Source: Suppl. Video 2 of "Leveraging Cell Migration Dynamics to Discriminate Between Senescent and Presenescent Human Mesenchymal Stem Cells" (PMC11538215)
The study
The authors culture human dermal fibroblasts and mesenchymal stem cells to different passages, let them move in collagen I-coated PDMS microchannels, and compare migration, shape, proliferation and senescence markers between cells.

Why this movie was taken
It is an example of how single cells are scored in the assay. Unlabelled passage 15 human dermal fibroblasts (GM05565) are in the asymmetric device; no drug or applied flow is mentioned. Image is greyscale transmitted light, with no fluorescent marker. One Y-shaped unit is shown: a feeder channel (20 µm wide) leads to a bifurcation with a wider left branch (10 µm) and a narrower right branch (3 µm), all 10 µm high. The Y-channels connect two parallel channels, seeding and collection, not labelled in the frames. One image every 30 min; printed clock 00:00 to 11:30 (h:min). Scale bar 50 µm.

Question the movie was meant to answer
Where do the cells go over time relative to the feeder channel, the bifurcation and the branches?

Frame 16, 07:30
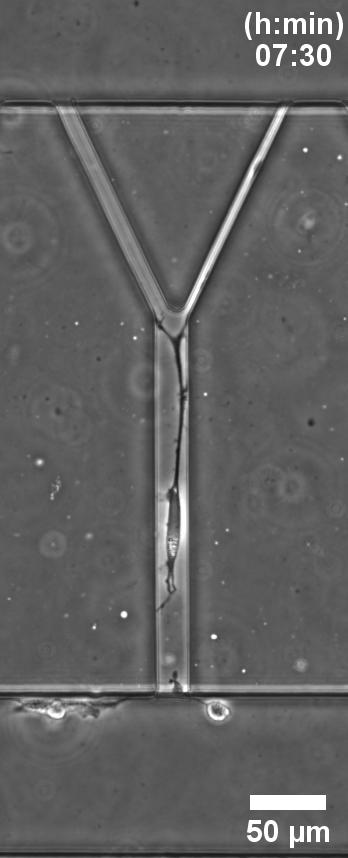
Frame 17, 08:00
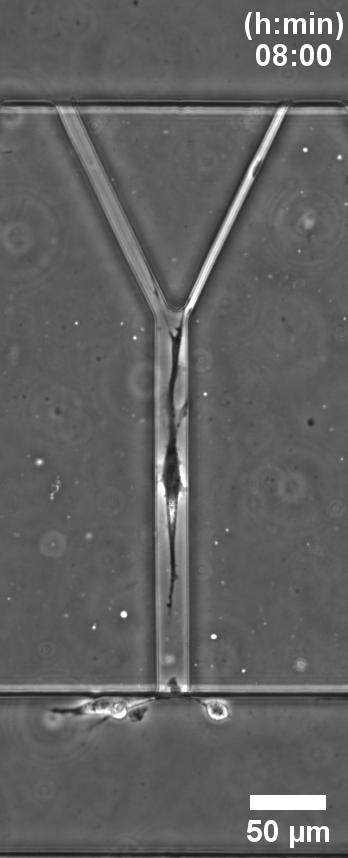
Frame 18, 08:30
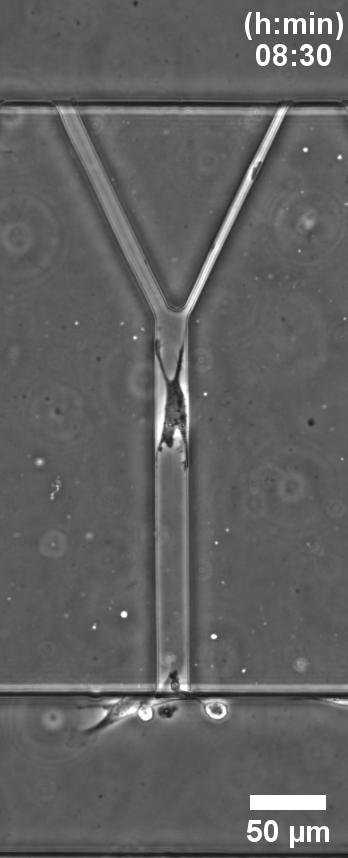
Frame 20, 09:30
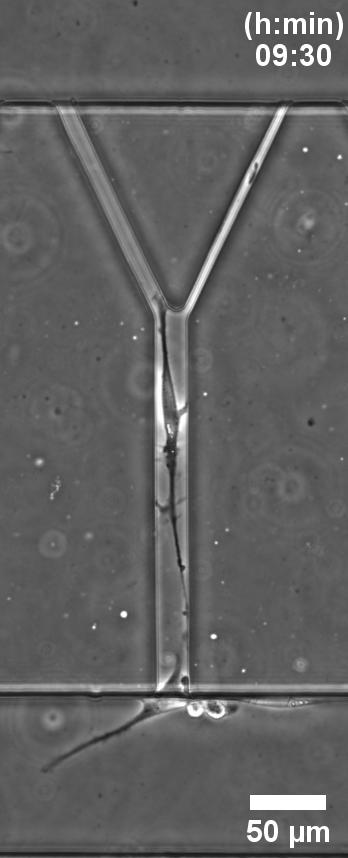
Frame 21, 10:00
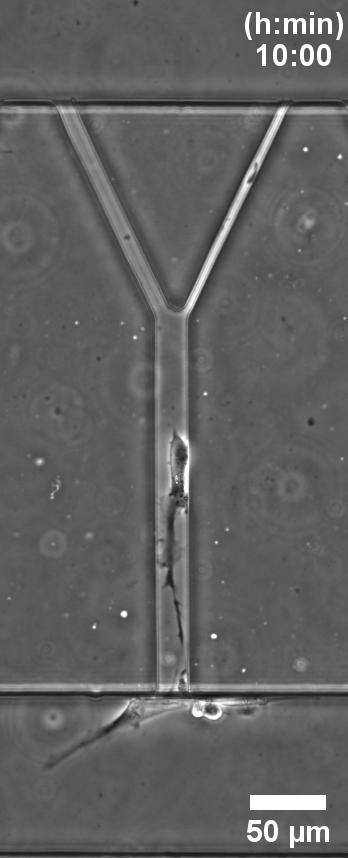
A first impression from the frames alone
Either end can win: slow two-ended extension, forward recoil, re-extension, then rearward recoil and polarity reversal. Seen: at 08:30 the rear end jumps forward and the cell becomes short and broad. By 09:00-09:30 it is again a long bipolar spindle. At 10:00 the front collapses, and by 10:30 the former rear leads as a broad ragged sheet. Known: adhesion failure under actomyosin tension produces abrupt retraction. Inference: polarity here looks like a repeatedly reset contest between two competent ends, decided by which grip fails, rather than a stable front that meets an obstacle. Two opposite recoils about 1.5 h apart in one cell are a compact example.

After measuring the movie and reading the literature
Stretched fibroblast loses rear grip, then front, reverses
One skin fibroblast stretched along a channel let go at its back and moved forward, then grew a new extension backwards, and then let go at its front and crawled out the way it came.

Can either end of a stretched fibroblast give way and so decide which way the cell goes? Causes cannot be tested here: the movie is unlabelled, has one image per 30 minutes, and holds one reversal in one cell. The one ordering test available went against pure grip failure.

The sequence of shapes is real. For hours the cell lay stretched along the feeder, its front reaching into the branches and its rear near the mouth. Between 07:00 and 07:30 the rear tip left the mouth by about 53 µm while the body hardly moved. Between 08:00 and 08:30 the rear came up another 92 µm, the body moved about 63 µm toward the bifurcation, and the cell shortened from about 200 to 90 µm. By 09:30 the rear had grown back about 115-120 µm. By 10:00 the front tip had withdrawn about 90 µm, and the cell then crawled to the mouth at about 130 µm/h behind a ragged sheet at the former rear. Drift and repeated or blended frames do not explain this.

Several measurements limit the reading. The new rear extension was present 30-60 minutes before the front collapsed, so front failure is not shown to have started the reversal. Nor is rear re-growth sufficient: it was followed by reversal in one of two episodes. Two earlier front withdrawals, one from each branch, did not reverse the cell. Extension was not slower than every recoil. The forward body step and rear retraction are similar in size to those of the ordinarily advancing cell of Video 1, so recoil cannot be told from crawling. That cell neither re-grew its rear nor reversed: 0 of 1 repeat. A neighbour's process inside the mouth may have contributed.

The source paper uses such a cell as its non-migratory example, pictures another cell turning back in Fig. 2b, and plots reduced persistence in Fig. 3; Figs 4 and 5 add nothing on this. The recoil sequence was not found in its text as read. The nearest paper opened, a review of one-dimensional migration, already describes competing end protrusions, stick-slip, spontaneous reversal and rear protrusions that favour it. Related studies cover short lanes, networks and fibroblasts in matrix.

What remains is a clear single-cell illustration, in a Y-channel, of known behaviour. The isolated body left in the 3 µm branch is unexplained and unproven as a piece of this cell.

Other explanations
1. Protrusion-led reversal (a new rear front appears by signalling and the old front is then withdrawn; grip failure secondary). For: rear growth precedes front collapse by 30-60 min and the front slips beforehand. Against: the same rear growth did not cause reversal at 03:00-04:00, and the final front withdrawal is large for one interval. About 45%; overlaps with the best explanation and cannot be separated from tension-driven detachment here.
2. Contact with, or a cue from, a second cell at the mouth. For: a neighbour settles at the mouth from 07:30-08:30 and has a process inside the feeder at 09:00-09:30, within about 10-15 µm of the re-extended rear tip at 09:30. Against: at 09:00 the rear had already re-grown with its tip still about 70 µm away, and the cell moved toward the neighbour. Sole cause about 10%; as a contributor not excluded.
3. Failed branch entry (the body cannot follow the front). For: the front entered the narrow branch by about 127 µm and later the wide branch, and gave up both. Against: it does not time the rear releases, and neither earlier branch withdrawal led to reversal. About 25% as a contributor.
4. Flow. None is mentioned; a small dark body in the left branch moves only a few µm, first one way then back, at 10:00-11:00. Under 5%.
5. Imaging artefact or identity swap. Drift under 2 px, no duplicated or blended frames, one cell followed continuously in the feeder. Under 3%.

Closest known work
Nearest: PMC11062138 (passages read), review of mesenchymal migration on 1D lanes. Same: protrusions at both ends, stick-slip, length oscillation, spontaneous reversal, protrusion competition, and rear protrusions favouring reversal. Differs: mainly MDA-MB-231 cells on printed lanes, many cells. Left as new: only the setting (one dermal fibroblast at a Y-bifurcation), no new principle.
PMC7153896 (passages read), quasi-periodic migration on short microlanes. Same: stop, shorten, repolarize the other way, mean time about 100 min. Differs: reversal set by a non-adhesive lane end with a compact cell; here the cell was elongated when the front gave way.
PMC12757058 (passages read), branched cells on networks. Same: competing arms, seesaw oscillations in stick-slip mesenchymal cells; it cites Ron et al. on single Y-junctions, not opened. Differs: endothelial cells and macrophages.
PMC9395190 (passages read), 3T3 fibroblasts in cell-derived matrix. Same: competing front and back protrusion/retraction, local detachment, and detached protrusions (cytoplasts). Differs: 3D matrix, force dipoles.
PMC10881163 (abstract opening only): fibroblasts retract a narrow trailing edge irregularly and abruptly.
PMC10150694 (abstract opening only): competing leading edges of neutrophil-like cells in bifurcating channels.

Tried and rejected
- Largest-dark-component length: the median background contained the cell and thin processes broke up. Replaced by gridded reading and an empty-channel tip detector.
- The tip detector merges the rear with mouth debris when the rear reaches the mouth (frames 8-15, 22-23), so those rear values, including the 07:00 start, rest on reading by eye.
- First branch strips missed the branches because the coordinates were wrong. Redone in a check.
- The body tracker locked onto the mouth in frame 19; the halo estimate (436) and visual value (about 410) were used.
- A dark dot in the left branch after 10:00 was considered as a torn-off front piece. It shifts back and forth and is gone by 11:30, so it is treated as floating debris.
- "Slow extension, fast recoil" as a general rule: rejected, since rear extension of 57-63 µm per 30 min matches or exceeds one of the retractions.
- Bulk flow, stage drift and spliced frames.
- Searches for specific stick-slip papers returned only the review among the relevant ones.

